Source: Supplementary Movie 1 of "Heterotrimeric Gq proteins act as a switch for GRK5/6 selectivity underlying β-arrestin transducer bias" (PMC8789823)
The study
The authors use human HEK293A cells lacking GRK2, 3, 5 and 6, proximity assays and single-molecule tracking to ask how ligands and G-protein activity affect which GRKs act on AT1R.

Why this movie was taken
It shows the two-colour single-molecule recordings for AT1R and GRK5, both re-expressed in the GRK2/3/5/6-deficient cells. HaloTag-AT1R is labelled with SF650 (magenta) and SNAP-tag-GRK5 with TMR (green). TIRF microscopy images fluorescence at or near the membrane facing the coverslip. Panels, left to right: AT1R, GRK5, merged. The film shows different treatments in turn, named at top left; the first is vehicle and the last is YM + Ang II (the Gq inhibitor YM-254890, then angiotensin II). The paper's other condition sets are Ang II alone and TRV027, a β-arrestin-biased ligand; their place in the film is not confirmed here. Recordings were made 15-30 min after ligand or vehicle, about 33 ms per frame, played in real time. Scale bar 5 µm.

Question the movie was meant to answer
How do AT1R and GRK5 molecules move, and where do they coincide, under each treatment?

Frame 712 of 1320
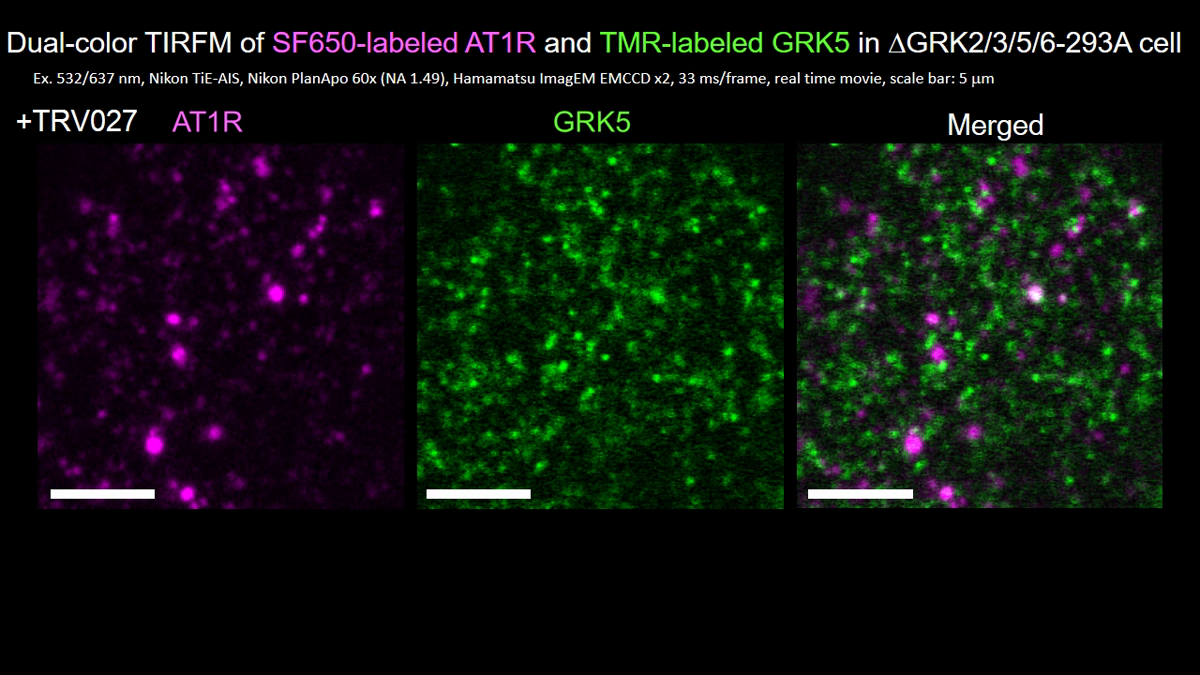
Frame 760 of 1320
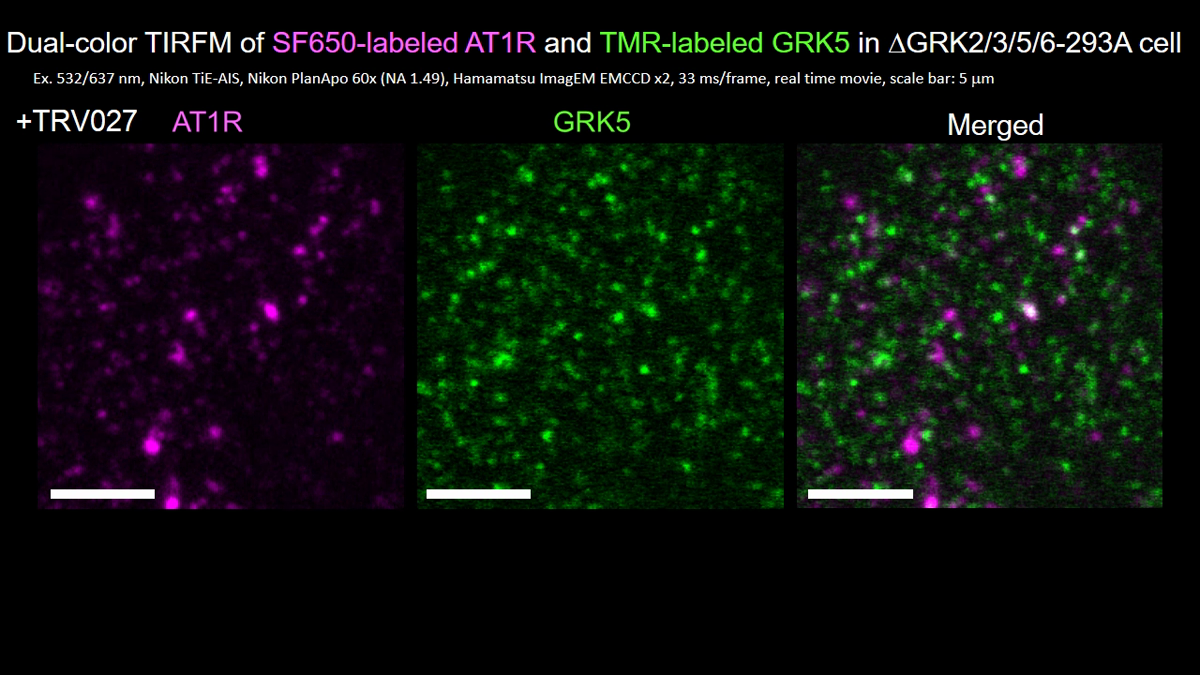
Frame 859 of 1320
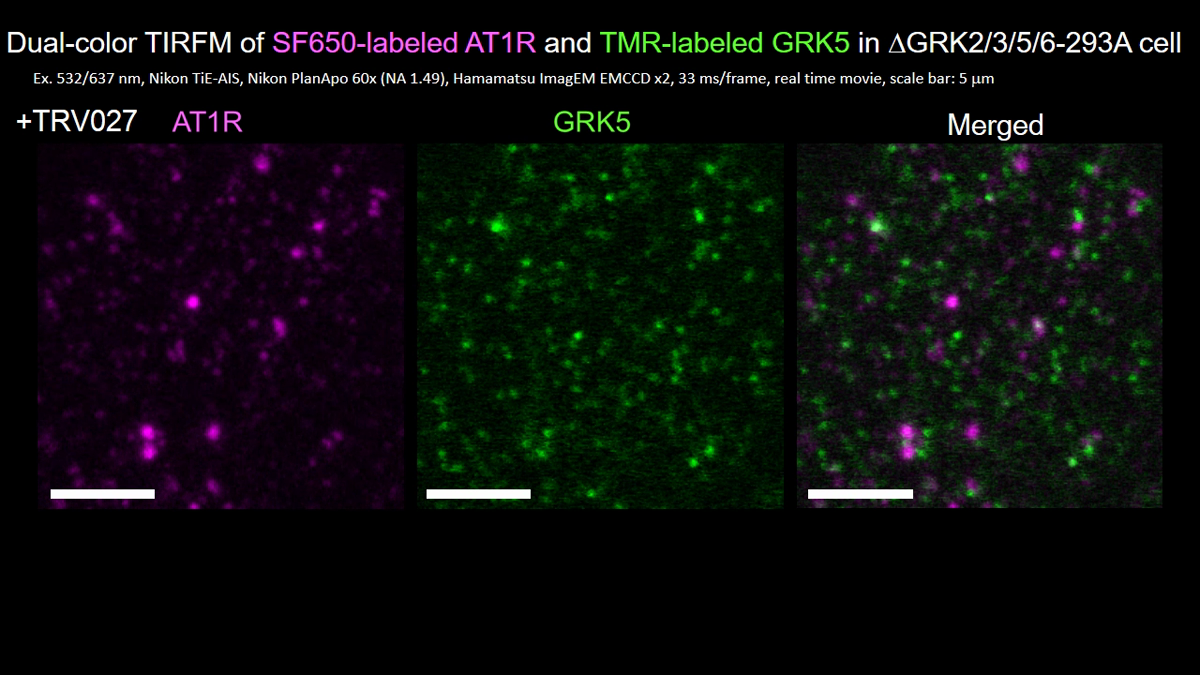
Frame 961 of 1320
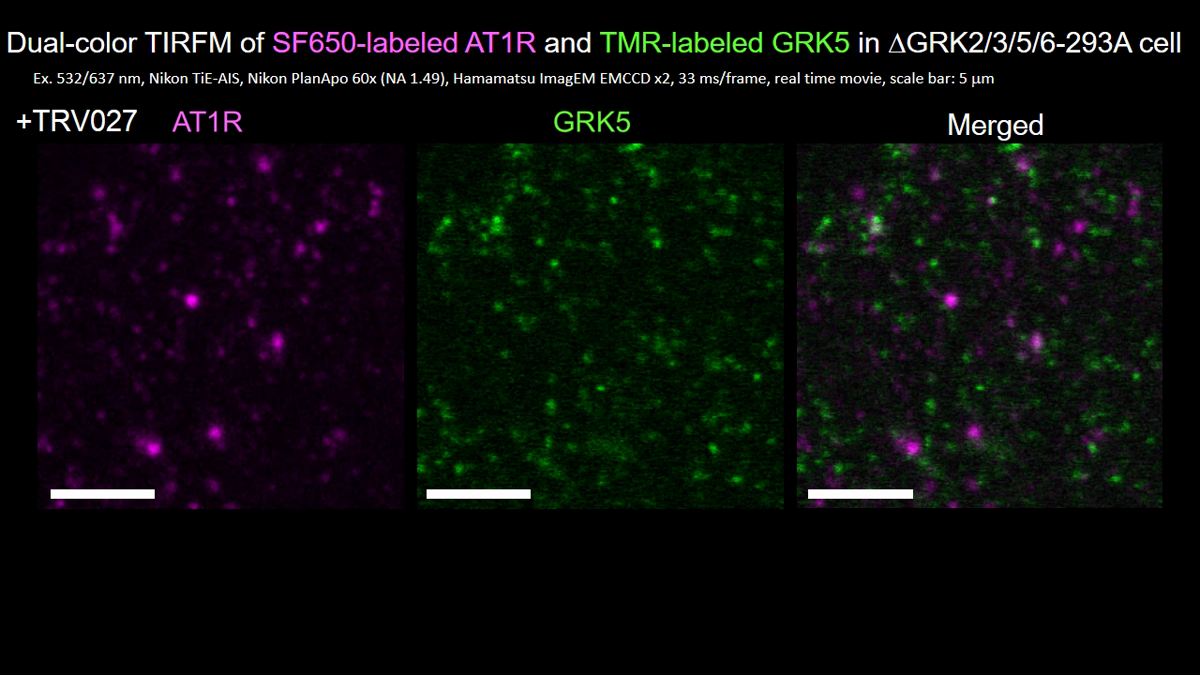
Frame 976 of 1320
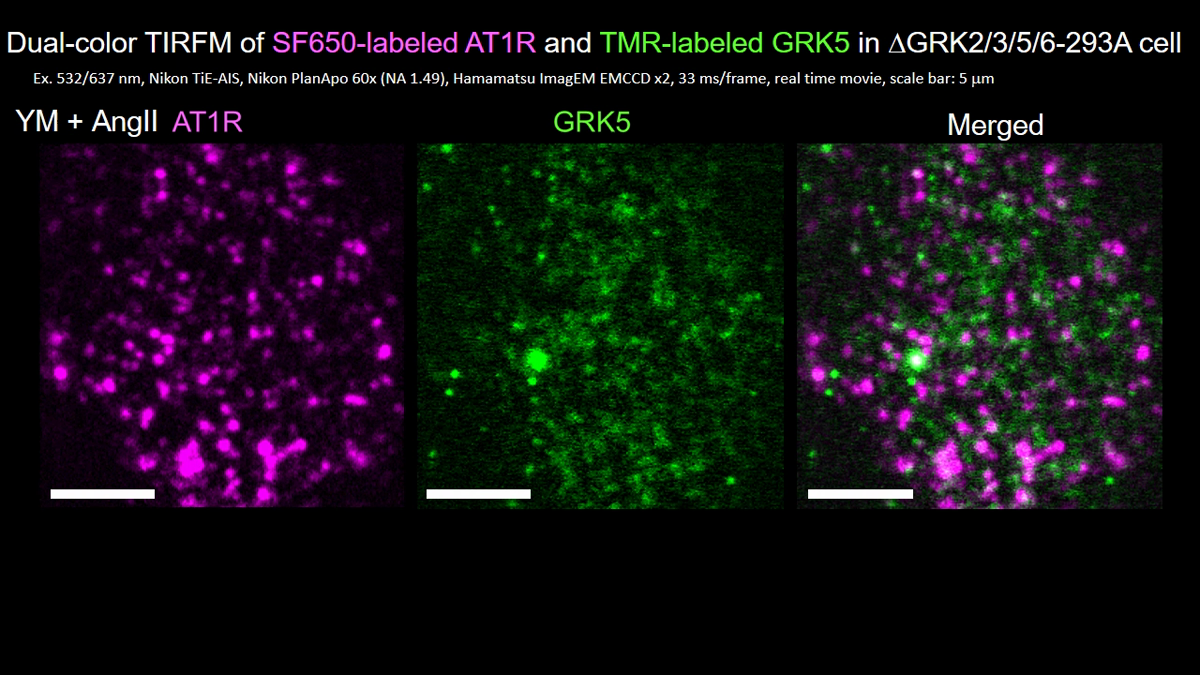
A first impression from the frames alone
AT1R and GRK5 share a structure that moves in repeated steps in one direction. Seen: the assembly makes three moves of roughly 0.7-0.8 µm, separated by pauses of about 2 s and all in broadly the same direction, while neighbouring assemblies stay put. GRK5 is strong in the first move, fades during the second and is faint in the third. Inference: stop-and-go motion suits a carrier on a cytoskeletal track better than a fixed coated pit, so GRK5 may stay with receptors after internalization under a β-arrestin-biased ligand. It does not prove direct binding.

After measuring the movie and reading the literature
A receptor cluster moves with kinase-channel signal
In one cell given a β-arrestin-biased drug, one large cluster of angiotensin receptors moved about 2.5 µm in three straight runs with rests; signal in the channel for the kinase GRK5 clearly moved with it in the first run, dropped during the second and was doubtful in the third.

What is missing comes first. There is no surface-accessibility test, organelle marker, cytoskeletal drug or dye-only control, and the claim rests on one object in one cell. Whether the cluster is internalized, motor-driven, or carries genuine GRK5 is untested.

What is seen: a large AT1R assembly in the TRV027 cell moves 2.47 µm in three straight runs of 0.72, 0.67 and 0.79 µm at 0.4-0.8 µm/s, with rests of 1.2 and 1.6 s. Runs are near-ballistic and rests are not; 0 of 20,000 reshuffles reach the net distance. The field does not drift. The directions span 45°, and two other bright receptor assemblies also move, so the first reader's 'same direction' and 'neighbours stay put' are only partly right.

GRK5-channel signal clearly moves with the cluster in one of three runs. It stays near 100 grey levels through the first run and rest and is gone from the vacated site. In the second run it drops from 103 to 31 between frames 814 and 829, while AT1R falls by about 40%. Afterwards it is within chance range in the second rest and weak in the third run, with fitted separations of 105-231 nm. Sharing in the third run is not established. Depth change, division and kinase release cannot be separated because of clipping.

The best reading is a membrane carrier moving in bursts, from the run-rest behaviour and elongated, extended shape. Bleed-through is excluded by green-poor receptor clusters of equal brightness, although two show weak green. Nonspecific dye or autofluorescence is not excluded: a stationary double-positive object in the GRK2 movie barely bleaches. Green also comes and goes on a static Ang II receptor spot, so signal loss need not reflect carrier movement.

Repetition is not shown. None of five other bright double-positive objects followed travelled 1 µm, but a few dim GRK2-movie tracks flagged automatically were not inspected. Nothing can be tied to TRV027 or GRK5.

The source paper appears to print this cluster as its TRV027 colocalization example in Fig. 4c and Supplementary Fig. 13a; the satellite spot has the same offset. No directed motion was found in passages read. Supplementary Figs 11, 12 and 14 were not opened. The paper's statistics from 20-29 cells are not challenged by one object.

Moving receptor endosomes are known. The nearest opened work besides the source reports GRK5 in EEA1-containing fractions. GRK5-channel signal on a moving AT1R cluster is the small remainder. Dye-only and Rab5 controls would test it.

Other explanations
1) Nonspecific TMR dye or autofluorescence in an endosome/lysosome: about 35%, not excluded. For: bleach-resistant double-positive objects occur also with GRK2 (Ang II: green 163 to 160, shift under 1 px); target green did not fall in frames 676-814 while the field mean fell 51 to 31 (clipping contributes early). Against: other AT1R assemblies have little green. 2) SF650 bleed-through: under 3%; green/magenta 0.50-0.61 on target, -0.14 to 0.19 on six other AT1R objects. Note 'big' (36 early) and L1 (23 mid) have weak green of about 3 null s.d., so neighbours are not all green-free. 3) Surface cluster or pit pulled by cortical flow: about 15%; other assemblies rest nearby, but L1 and 'big' (exponents 1.56, 1.21) also drift. 4) Drift or splicing: rejected. 5) Random diffusion: rejected by exponents and reshuffling. 6) Chance GRK5 overlap: rejected before frame 814; not rejected for rest 2 and doubtful in run 3. 7) Green loss by kinase release, scission of a green-rich part, sinking, or bleaching: not separable; simple gradual bleaching fits the abrupt drop poorly.

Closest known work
Nearest opened: PMC8789823 (source): longer AT1R-GRK5 colocalization and more immobile molecules with TRV027, plus receptor internalization and β-arrestin on endosomes; left as new: the directed movement of one cluster with GRK5-channel signal. PMC12925215 (opened, passages): GRK5 in caveolin fractions and in heavier fractions that contain EEA1, endothelial cells; no live motion, no AT1R. PMC7919044 (opened, passages): GRK5 review; no GRK5 carriage on vesicles in the passages read. Abstracts only: PMC7737607 and PMC6163544 (microtubule motors move early endosomes, same kind of motion, no GRK); PMC11548881 (G proteins on endosomes). Ten title/abstract searches found no GRK5 moving with a receptor carrier; this is not proof of absence.

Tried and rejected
Drift, channel misregistration (0.5 px or less) and repeated frames (repeats from 952 only) as causes; bleed-through; diffusion. Abandoned: comparing mobile fractions between ligands, since tracks hop in dense fields (30 of 48 'mobile' in vehicle; one TRV track merged onto the target). Dropped from the first submission: that no other double-positive object travels, because dim GRK2-movie tracks were uninspected; and that GRK5 rides the third run. Molecule counts from brightness were not attempted because of clipping.

